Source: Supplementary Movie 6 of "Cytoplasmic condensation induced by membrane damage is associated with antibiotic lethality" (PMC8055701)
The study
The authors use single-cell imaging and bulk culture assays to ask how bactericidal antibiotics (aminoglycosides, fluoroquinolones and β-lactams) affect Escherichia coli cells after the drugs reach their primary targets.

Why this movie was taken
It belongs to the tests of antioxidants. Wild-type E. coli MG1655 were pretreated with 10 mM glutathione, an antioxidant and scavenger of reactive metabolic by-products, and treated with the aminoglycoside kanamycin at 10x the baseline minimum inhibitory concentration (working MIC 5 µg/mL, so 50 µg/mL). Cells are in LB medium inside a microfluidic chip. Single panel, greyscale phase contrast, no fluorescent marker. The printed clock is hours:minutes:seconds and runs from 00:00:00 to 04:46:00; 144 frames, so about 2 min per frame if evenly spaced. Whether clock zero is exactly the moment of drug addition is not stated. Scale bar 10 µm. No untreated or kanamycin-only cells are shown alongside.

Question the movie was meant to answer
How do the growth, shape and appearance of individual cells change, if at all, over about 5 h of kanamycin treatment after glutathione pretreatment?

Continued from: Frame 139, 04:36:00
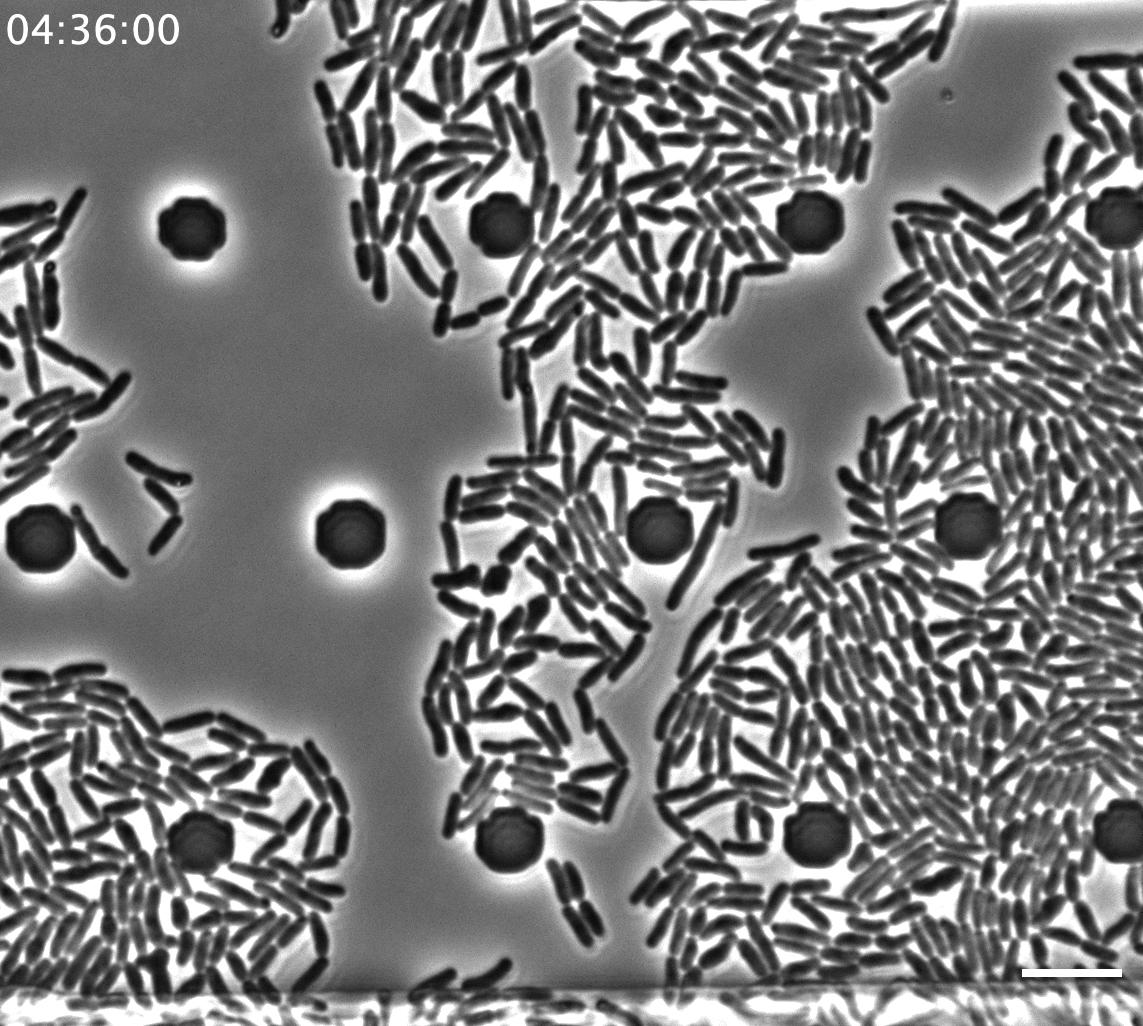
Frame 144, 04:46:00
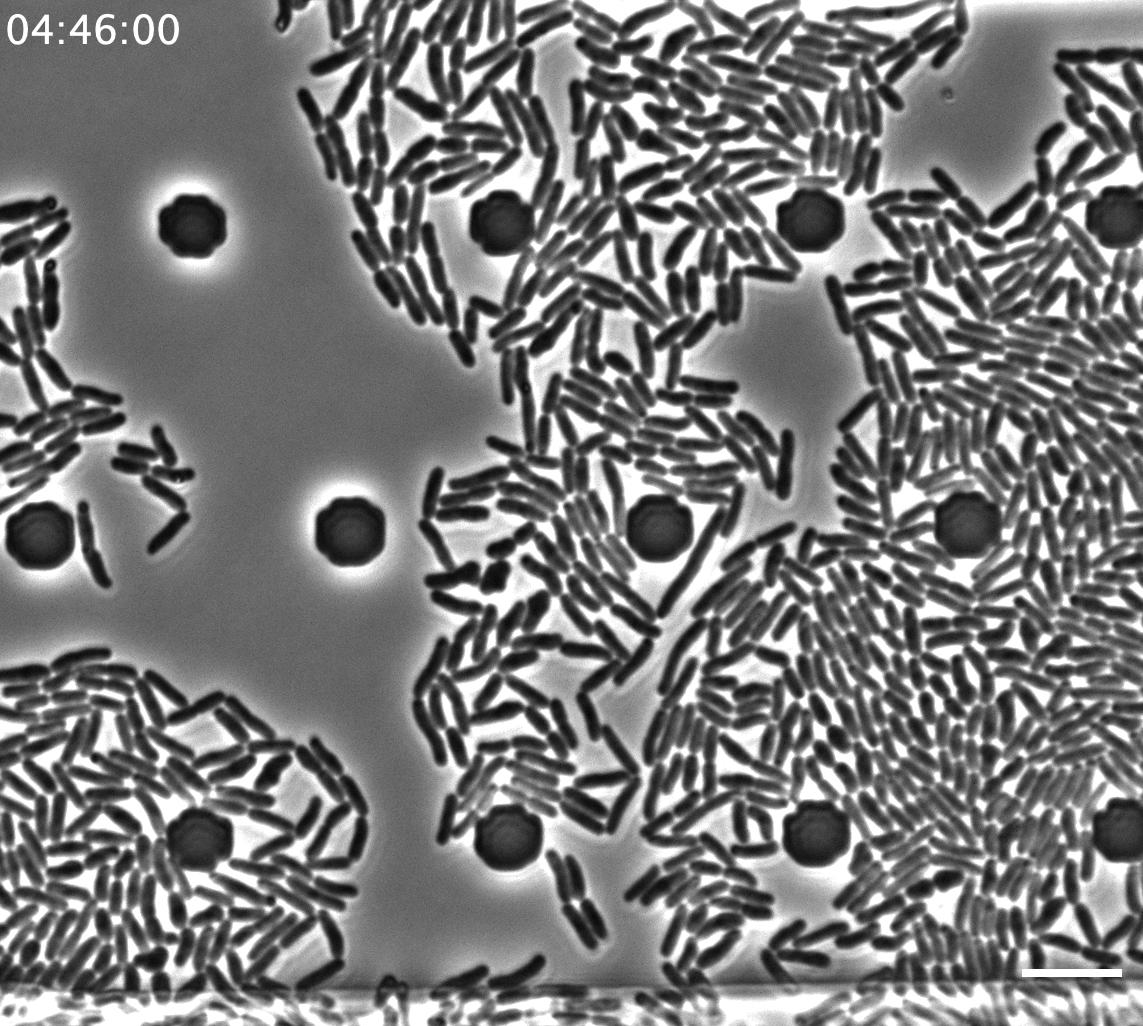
The cells are still proliferating at the end of the record, so translation, wall synthesis and septation remain functional in most of them after nearly five hours. The rod at the open tip of the upper mid-chamber group still lengthens, by roughly 10 to 15% in 10 minutes. The rod that had landed on the right-hand colony's upper edge appears to split into two dark daughters, and that colony spreads into the remaining gap.

The rod along the mid-chamber post gains about 9%, reaching roughly 13 µm without a clear septum. Its doubling time has held near 80 minutes for three-quarters of an hour, so slow growth with delayed division fits better than progressive arrest; mild kanamycin injury is one possible cause. The left rod of the upper mid-chamber group, by contrast, shows no clear further growth, still dark and undivided with its spot at mid-cell. One arrested cell among many growing ones suggests uneven injury rather than a common limit.

Two extra cells beside the small group of four in the left-hand open area appear suddenly at 04:46, just as the neighbouring chain loses a projecting arm, so they probably moved.

I see no clear lysis or general filamentation. Growth therefore persists despite the nominal kanamycin dose. Set against the companion movie with kanamycin alone, where growth had stopped and many cells had paled by this time, that is a striking difference, but glutathione protection, reduced uptake and poor drug delivery remain indistinguishable.

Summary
*E. coli* coordinates ribosome-driven biomass synthesis, peptidoglycan extension and mid-cell septation. Kanamycin should disrupt this through mistranslation, but here growth prevails. During the first quarter-hour the intact rods elongated slowly, doubling in roughly 90 to 140 minutes, and most founders were then swept away alive. The remaining and newly landed cells sped up: one chain completed a round of division by about 00:44, with a doubling time near 40 minutes. From about 00:54 to 03:00 the groups I could follow doubled in roughly 28 to 37 minutes and divided repeatedly, so protein synthesis was sustaining full cell cycles. Elongating sisters hinged, buckled and packed side by side, while flow moved cells between groups. From about 03:10 growth eased a little; an untouched lone rod doubled in about 39 minutes. After 03:48 it became uneven. Some rods still doubled in 38 to 46 minutes, one slowed to about 80 minutes and reached 13 µm undivided, and one stopped near 10.8 µm at about 04:26. A few cells also became broad and misshapen while continuing to divide. By 04:46 sparse cells had become crowded colonies of mostly dark, smooth rods. I saw no clear lysis and no general filamentation. Late slowing could reflect nutrient depletion, cell-specific stress or mild kanamycin injury.

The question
The movie answers the descriptive question fairly clearly, but the role of glutathione only partly. Most cells elongate, divide and keep a normal rod shape and dense cytoplasm for nearly five hours. Compare 00:00, 02:02, 03:10 and 04:46; 02:02 to 03:10 shows sustained proliferation best. Exceptions are the misshapen lineage (03:10, 03:48, 04:20), the slow 13 µm rod and the arrested rod (04:46). In the companion movie with kanamycin alone at the same dose, cells grew for about 20 to 30 minutes, then stopped; some paled and turned granular from about two hours, and many had done so by 04:48. After a 30-minute treatment and washout, most visible cells stayed arrested and only a few founded colonies. The contrast supports protection by glutathione, downstream of the ribosome or earlier. These are separate recordings, though, with no glutathione-only cells or confirmed dosing time here, so reduced kanamycin uptake or incomplete delivery remain possible. Simple acidification fits less well, because at pH 6 aminoglycosides still disrupted ribosomes and were bacteriostatic elsewhere (PMC7406350).

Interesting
1. Abnormal wall shape passes through at least two divisions in the lower mid-chamber group. A bulging daughter about 2 µm wide separates by 03:06, divides by 03:44 into two distorted daughters, and one of these divides unevenly by 04:14 into a rod and a blocky stub. Growth before each division is near normal. Mild envelope injury is one explanation. Confidence is high for the shape and descent, low for the cause. Test with a membrane dye and fluorescent D-amino acids, with and without each compound.

2. One rod in the upper mid-chamber group slows from 03:58 and stops near 10.8 µm by about 04:26, with a small dark-rimmed spot fixed at mid-cell from about 04:08. This may be individual kanamycin injury with aggregated, mistranslated protein, or a particle stuck to the cell. Confidence is moderate for arrest, low for the spot. An aggregate reporter such as IbpA-YFP and a viability dye would test it.

3. Round bodies under 1 µm persist at cell poles in the left-edge group (03:20 to 03:58). They could be minicells; under streptomycin, minicells can carry away damaged protein aggregates in a minicell-producing mutant (PMC6147132). Inclusions or debris are also possible. The bright bead in the open area nearby has been there since the start and is debris. Confidence is low. DNA and membrane dyes would distinguish these.

